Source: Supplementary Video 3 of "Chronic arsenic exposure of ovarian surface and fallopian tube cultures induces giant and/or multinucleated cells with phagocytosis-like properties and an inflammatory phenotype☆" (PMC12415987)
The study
The authors expose matched ovarian surface (OCE1) and fallopian tube (FNE1) cultures from one donor, immortalized with a GFP-hTERT vector, to low-dose sodium arsenite for up to six weeks and examine the cells.

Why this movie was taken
It follows live OCE1 cells in 1 µM sodium arsenite, between weeks 3 and 4 of exposure; a separate movie shows vehicle-treated cells. Green is most likely GFP from the immortalizing vector; red is Cytotox Red, a dye that enters cells with compromised membranes. Single panel, Incucyte ZOOM, 10× magnification, one image every 30 min. The printed clock runs from day 7, 1:00 to day 13, 18:30; it does not count days since exposure began. Field 1.70 × 1.27 mm, scale bar 300 µm. A white circle added by the authors marks a region to watch.

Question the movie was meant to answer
What do individual cells in an arsenic-exposed culture look like and do over several days, and how do they behave towards their surroundings?

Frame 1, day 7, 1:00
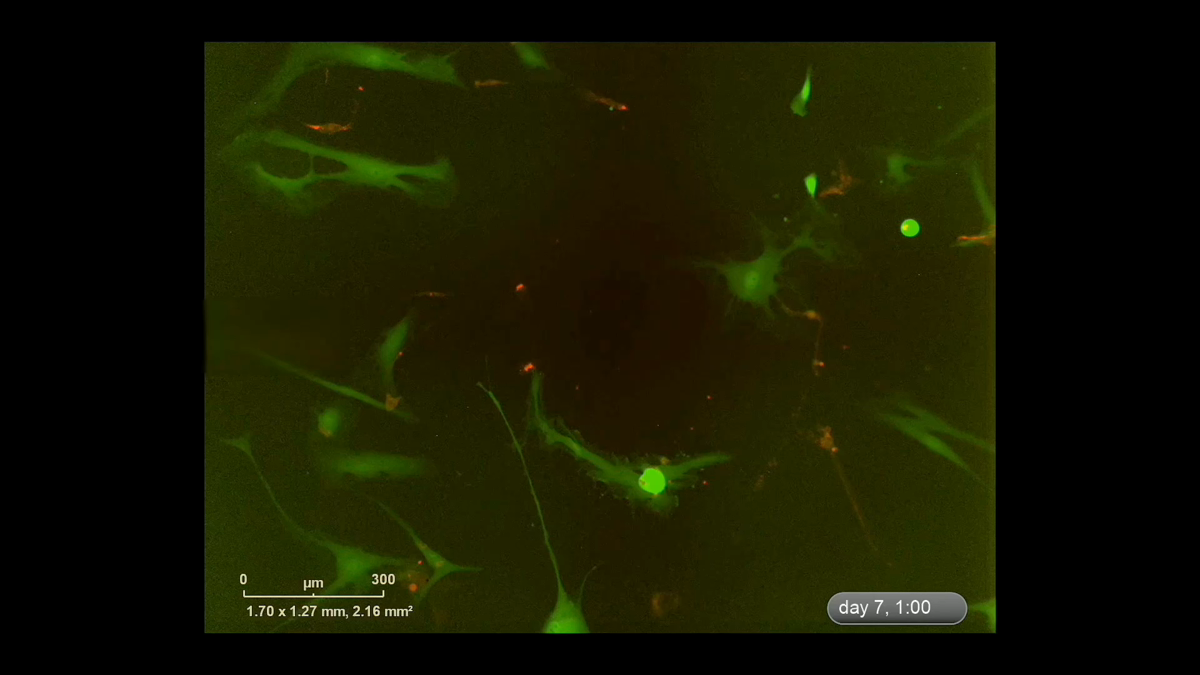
These are ovarian surface epithelial cells, whose parent tissue is a single layer covering the ovary that spreads and divides to repair ovulation wounds. hTERT maintains their telomeres, so replicative telomere loss should not limit them, although stress can still force senescence. Arsenite binds protein thiols and promotes oxidative stress, and the movie can show whether weeks of low exposure leave cells dividing, arrested, dying or interacting abnormally with their neighbours.

The culture is now sparse and heterogeneous, with no continuous epithelial sheet. Many GFP-positive cells are thinly spread and hundreds of micrometres long. One extends a process nearly 500 µm, and a stellate cell has many thin protrusions, so these cells still hold substantial adhesion and cytoskeletal organization. Their size is compatible with stress-induced senescence, but low density also permits spreading, and shape alone cannot establish arrest. Much smaller, compact cells have brighter GFP, probably partly because their cytoplasm is thicker. Two rounded cells could be dividing or detaching; the isolated one contains a small Cytotox Red-positive spot, which hints at damage or attached debris rather than proving death.

Cytotox Red marks shrunken remnants and fragments, evidence of earlier death. The stellate cell appears to touch one such strand, but a single frame cannot distinguish chance contact from pulling or engulfment.

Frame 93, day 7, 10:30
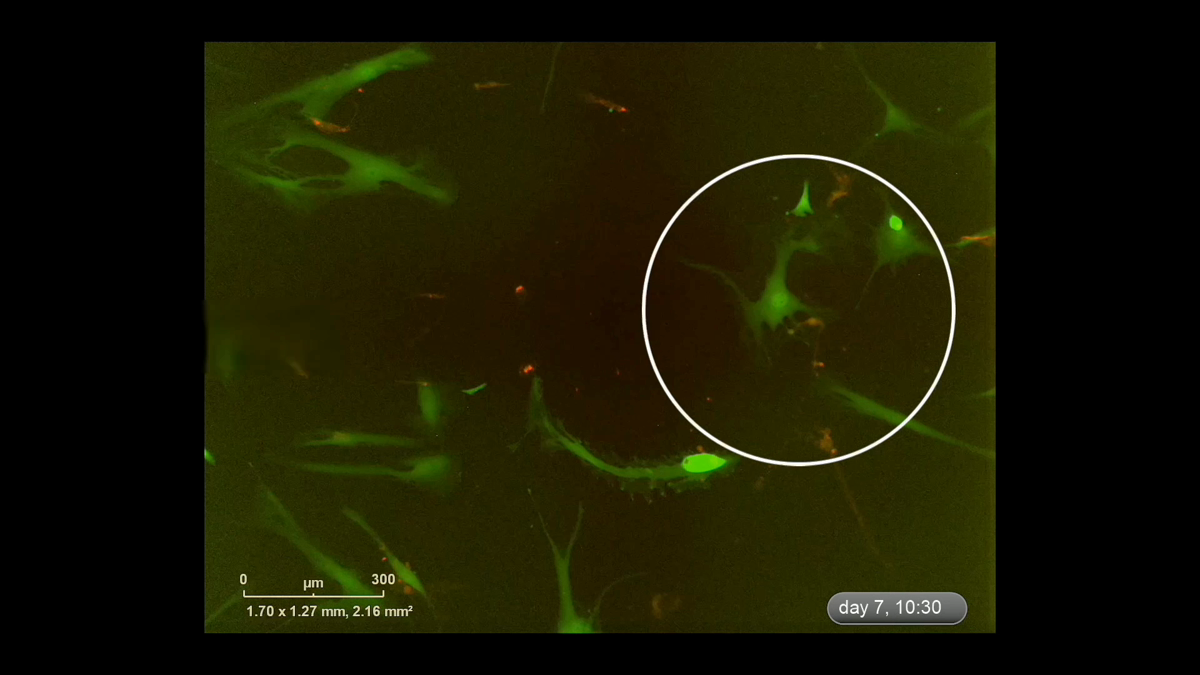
One of these cells probably divides and others actively remodel, so weeks of arsenite have not abolished proliferation, adhesion, contractility or motility. The isolated rounded cell becomes two-lobed by 2:00. One lobe spreads over the next hour into a stellate cell, while the other stays on it as a smaller bright ball that keeps the small Cytotox Red spot. A cleaving cell with one daughter slow to re-spread would look like this; two stacked cells are the alternative. Both parts keep their GFP, so the spot is more likely attached or internal debris than a sign of death. The larger bright cell elongates and shifts along its crescent-shaped neighbour without producing visible daughters; it is probably crawling over that neighbour.

The process of nearly 500 µm holds until about 7:00, then breaks. The parent cell retracts its stump, while a GFP-positive fragment contracts near the former tip, apparently membrane-sealed because it retains GFP. Tension probably overcame a thin, anchored process.

The stellate cell remodels its arms, and the nearest end of the dead strand bends and shortens while its distal beads barely move. This favours local pulling, but uptake is not shown.

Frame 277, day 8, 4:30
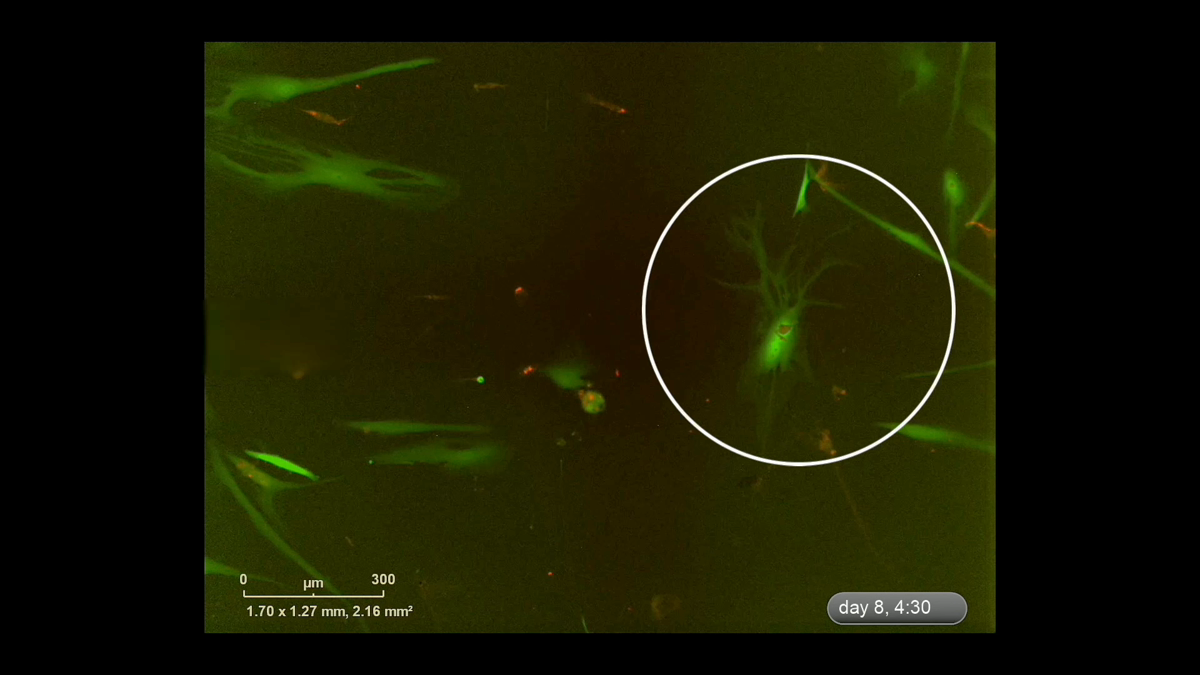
The stellate cell is probably engulfing the dead neighbour's remains, so chronic arsenite has not disabled non-professional phagocytosis, a common ability of normal tissue cells (PMC6695441). It draws the Cytotox Red-positive strand against its body by 16:30, across its edge by 22:30, then compacts it into a GFP-excluding pocket beside the nucleus. That pocket suggests a large phagosome displacing cytoplasm, probably closed by actin-driven membrane, although a deep surface indentation remains possible. The cell's own nuclear region stays free of dye, and it keeps extending branched arms.

The bright cell on the crescent shows dye-positive debris in a GFP-excluding pocket of its own by 15:30. Then, between 16:00 and 16:30, the crescent cell abruptly collapses, leaving a rounded, GFP-positive mass whose Cytotox Red signal rises over the next hour, so it probably died. The bright cell is gone too, and whether it detached or joined the mass is unclear. Another cell crawls nearly 300 µm and reaches this corpse; guidance by death signals is only a guess.

The bright ball on the formerly rounded cell flattens from about 12:00 and is a separate, spread cell by 15:00, so it was no corpse being engulfed. One rounded cell has given two living ones, which supports division, and the dye spot stays with this late-spreading daughter as internal debris.

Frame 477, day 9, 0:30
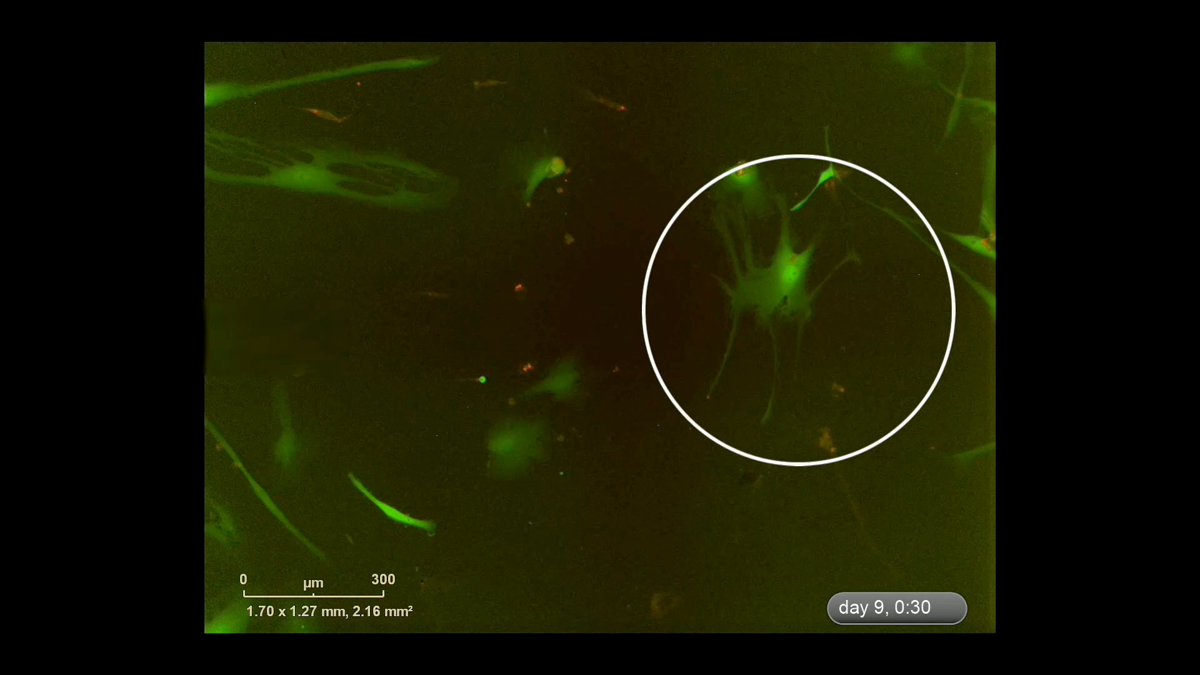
The migrating cell has captured the corpse it reached and now carries it as cargo, so arsenite-exposed cells can bind dead neighbours and still generate traction. The rounded, Cytotox Red-positive mass travels about 500 µm with its carrier in 20 h, nearly pausing between 9:30 and 13:30, then covering about two thirds of the distance in the last 11 h. It sheds fragments along the way, so at least part is probably surface-bound or incompletely engulfed, and internalization remains unproven.

The stellate cell holds its own cargo while moving toward its small, bright neighbour. Its body and nucleus advance while rear arms thin into long trailing processes, as expected when old adhesions release slowly. The dye-positive pocket moves with the nucleus and ends as a small spot beside it. That favours internalization, with compaction or digestion possible; the dark gaps behind the nucleus could be vacuoles or thin cytoplasm.

Another cell bearing dye-positive material arrives near the stellate cell's forward arms. The large, fenestrated cell barely moves, so motility varies widely, and no division is evident.

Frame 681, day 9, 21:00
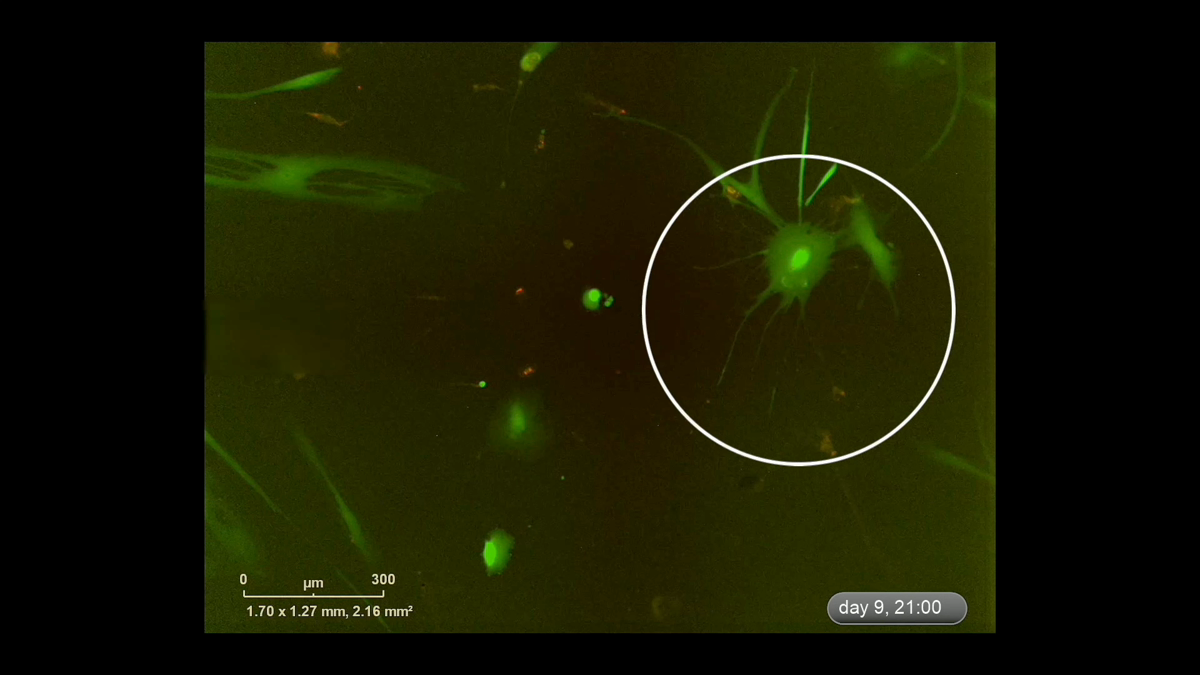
The stellate cell has become the hub of a small cluster, so these arsenite-exposed cells can still approach and hold contacts. It stays near its old site and draws its spread rear into a rounder body with many radial protrusions. The debris-bearing cell settles against its arms, a bright spindle cell arrives from outside the circle and touches its edge by 17:30, and a third follows its own long leading process inward, then spreads beside it. Soluble cues, debris or adhesion could favour this gathering, but chance contact is possible. The stellate cell's dark gaps disappear, and its centre turns uniformly bright, probably from thickening; the cargo is no longer clearly traceable, so digestion remains unproven.

The corpse carrier moves another 200 µm or so, leaving fragments and a thin trailing tail. Elsewhere, a migrating cell reverses, then rounds into a bright sphere between 18:00 and 18:30 and stays round for about 2 h. By 21:00 the sphere has partly flattened and small bright lobes sit beside it. It excludes Cytotox Red, so this is probably mitotic rounding with a lopsided cleavage, although blebbing or early death is not ruled out.

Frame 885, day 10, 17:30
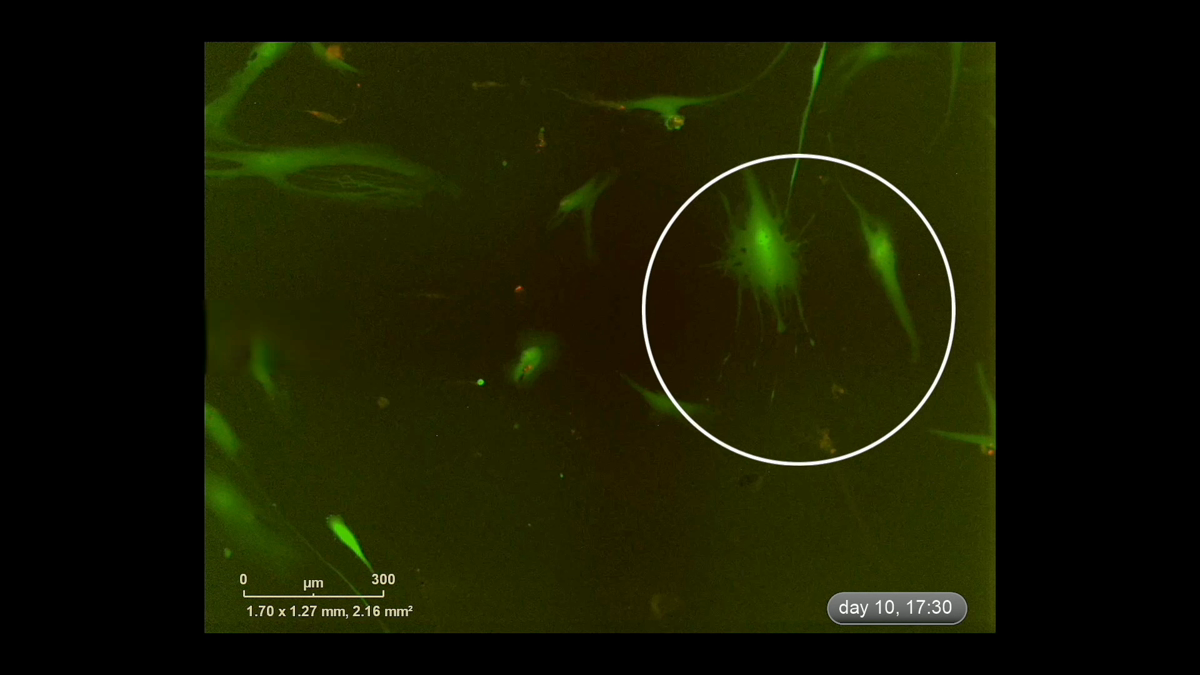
This rounded cell completes a division after weeks of arsenite, so growth arrest is not universal. By 0:30 two similar, flattened cells lie side by side in its place, and they then separate, one crawling toward the circle. Both remain spread 17 h later. The other daughter reaches a dye-positive remnant with its tip by about 3:30 and draws it against its body, so a newly divided cell also handles dead material.

The cluster proves temporary. The debris-bearing cell pulls away from the stellate cell between 3:30 and 6:00, still carrying its dye-positive cargo. The stellate cell and its other neighbour both hold a Cytotox Red-positive strand, stretched between them until about 10:00; the neighbour then wins it, gathering it against its body by 11:00 as they part. Shared debris may have prolonged contact, though it does not establish attraction. The short bright cell between them rounds up at about 7:30 and is gone by 8:30, its fate unclear.

Outside the circle, another cell moves over a dye-positive remnant, which by 14:00 sits in a dark pocket, suggesting further engulfment. Small dark holes appear in the stellate cell, possibly vacuoles.

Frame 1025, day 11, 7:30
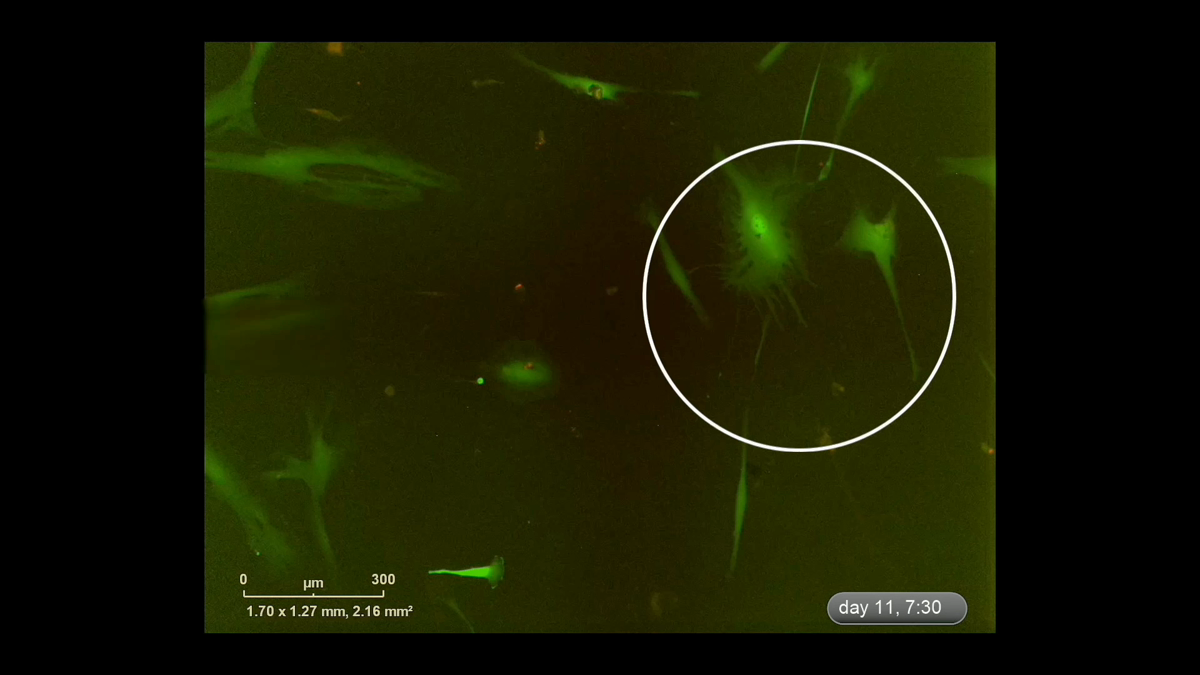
The cells are handling debris and repeatedly changing direction, with no new division or death evident, so proliferation looks sparse while motility persists. The right-hand neighbour repolarizes: its leading tip shortens and forks by 0:30, then it spreads a broad lamella toward the stellate cell, while its rear stays anchored and thins. It keeps dye-positive specks. One daughter of the recent division approaches the stellate cell's arms from below, then turns away, paying out a fine tether over 200 µm long. Its sister crawls in from outside the circle and settles alongside, dropping its dye-positive remnant from its tail between 2:00 and 3:00. It had carried that remnant a net 150 µm or so since the day before, so binding debris need not lead to engulfment.

Above the circle, the debris-bearing cell that left the cluster retracts its long tail, and its cargo shifts from a hanging position onto its body, favouring engulfment without excluding surface carriage. Nearby, another cell's process reaches a small dye-positive remnant at about 0:00 and swells around it.

The stellate cell stays put and webs the spaces between its arms. Its dark holes cluster at this margin, so they are more likely gaps between protrusions than the vacuoles I suggested.

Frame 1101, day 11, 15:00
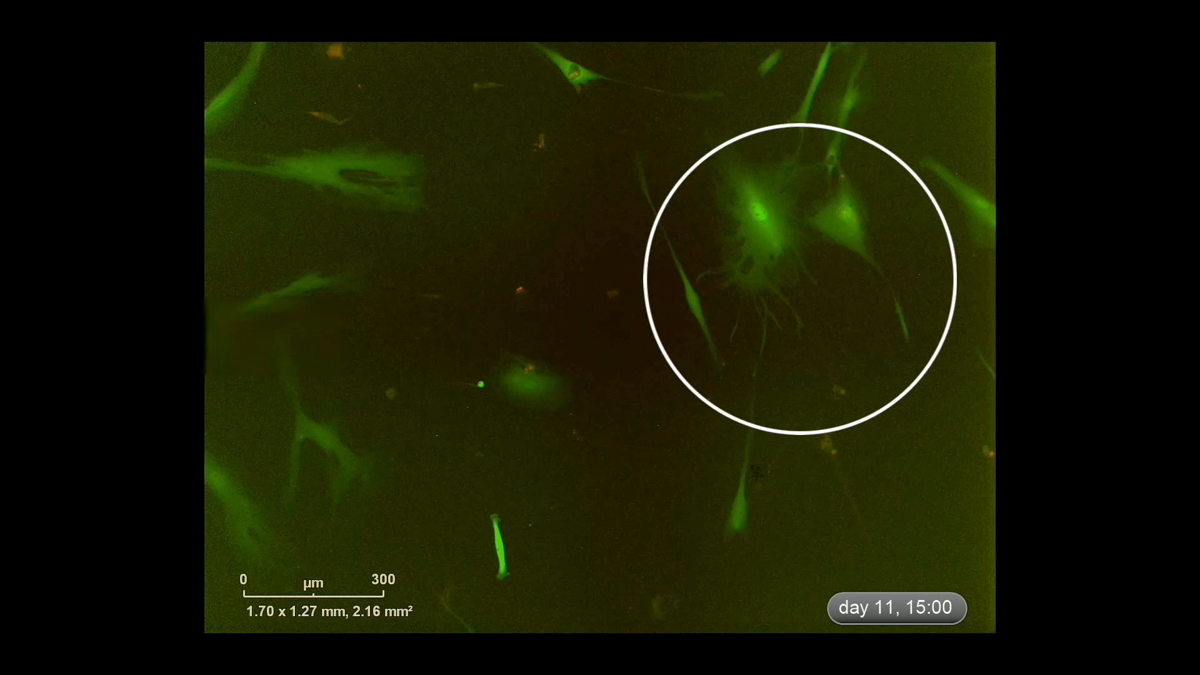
These cells are polarizing and releasing old adhesions in bursts, again without a visible division or new Cytotox Red uptake. The right-hand neighbour pulls its body toward the stellate cell, stretching its anchored rear into a thin tail with a distal swelling. Its dye-positive specks shift from the upper edge onto the body by 13:30, as rearward surface transport or uptake would produce. Its upper tip meets the cell descending from above, whose leading end still holds its own dye-positive remnant beside a dark pocket; a junction is not evident.

The stellate cell shifts about 25 µm upward, leaving its lower arms as slender, curved retraction fibres. Dark spots beside its nucleus enlarge, then fade by 15:00; unlike the marginal gaps, these could be vacuoles.

The bright spindle cell below withdraws its tail, rounds at 10:00 and re-elongates nearly perpendicular, so this rounding was repolarization. The large fenestrated cell abruptly retracts its right edge after 13:00, so it is not immobile. Above the circle, the carrier's cargo now sits within a GFP-rimmed pocket, strengthening the engulfment reading.

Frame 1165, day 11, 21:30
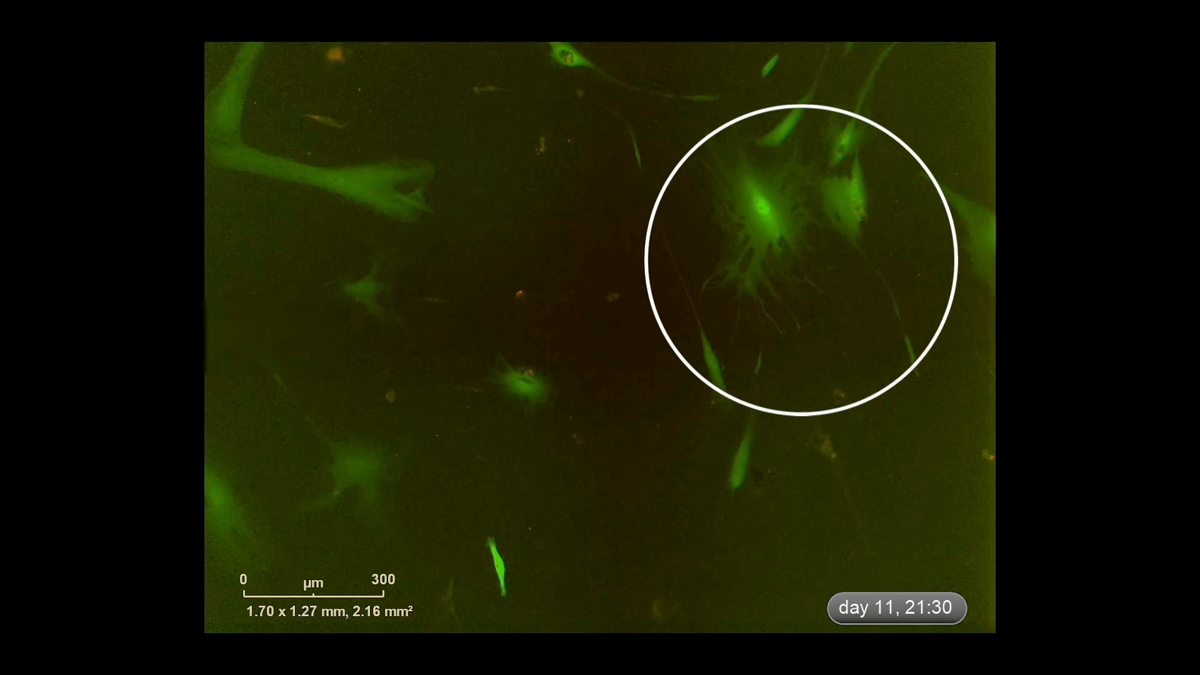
Several of these cells are being stretched between opposing ends, so arsenite-exposed cells still crawl but do not always settle on one direction. The right-hand neighbour withdraws its lamella from the stellate cell and shifts away, while the swelling on its thinned tail advances at least 50 µm outward. That swelling is therefore not just the passive anchored rear I described; it probably has its own actin-driven protrusion. The spindle cell at the circle's left edge moves about 140 µm down as its upper swelling goes the opposite way, leaving a barely visible thread.

The tethered cell below turns back, advancing roughly 100 µm toward the stellate cell while its tether breaks or withdraws, leaving a small bead. From above, another cell fans out near the stellate cell's arms, then turns alongside them, compatible with contact-inhibited locomotion.

The large fenestrated cell's hole opens into a fork as its edge retracts. Above the circle, the carrier's cargo remains GFP-rimmed. No division or new death is evident.

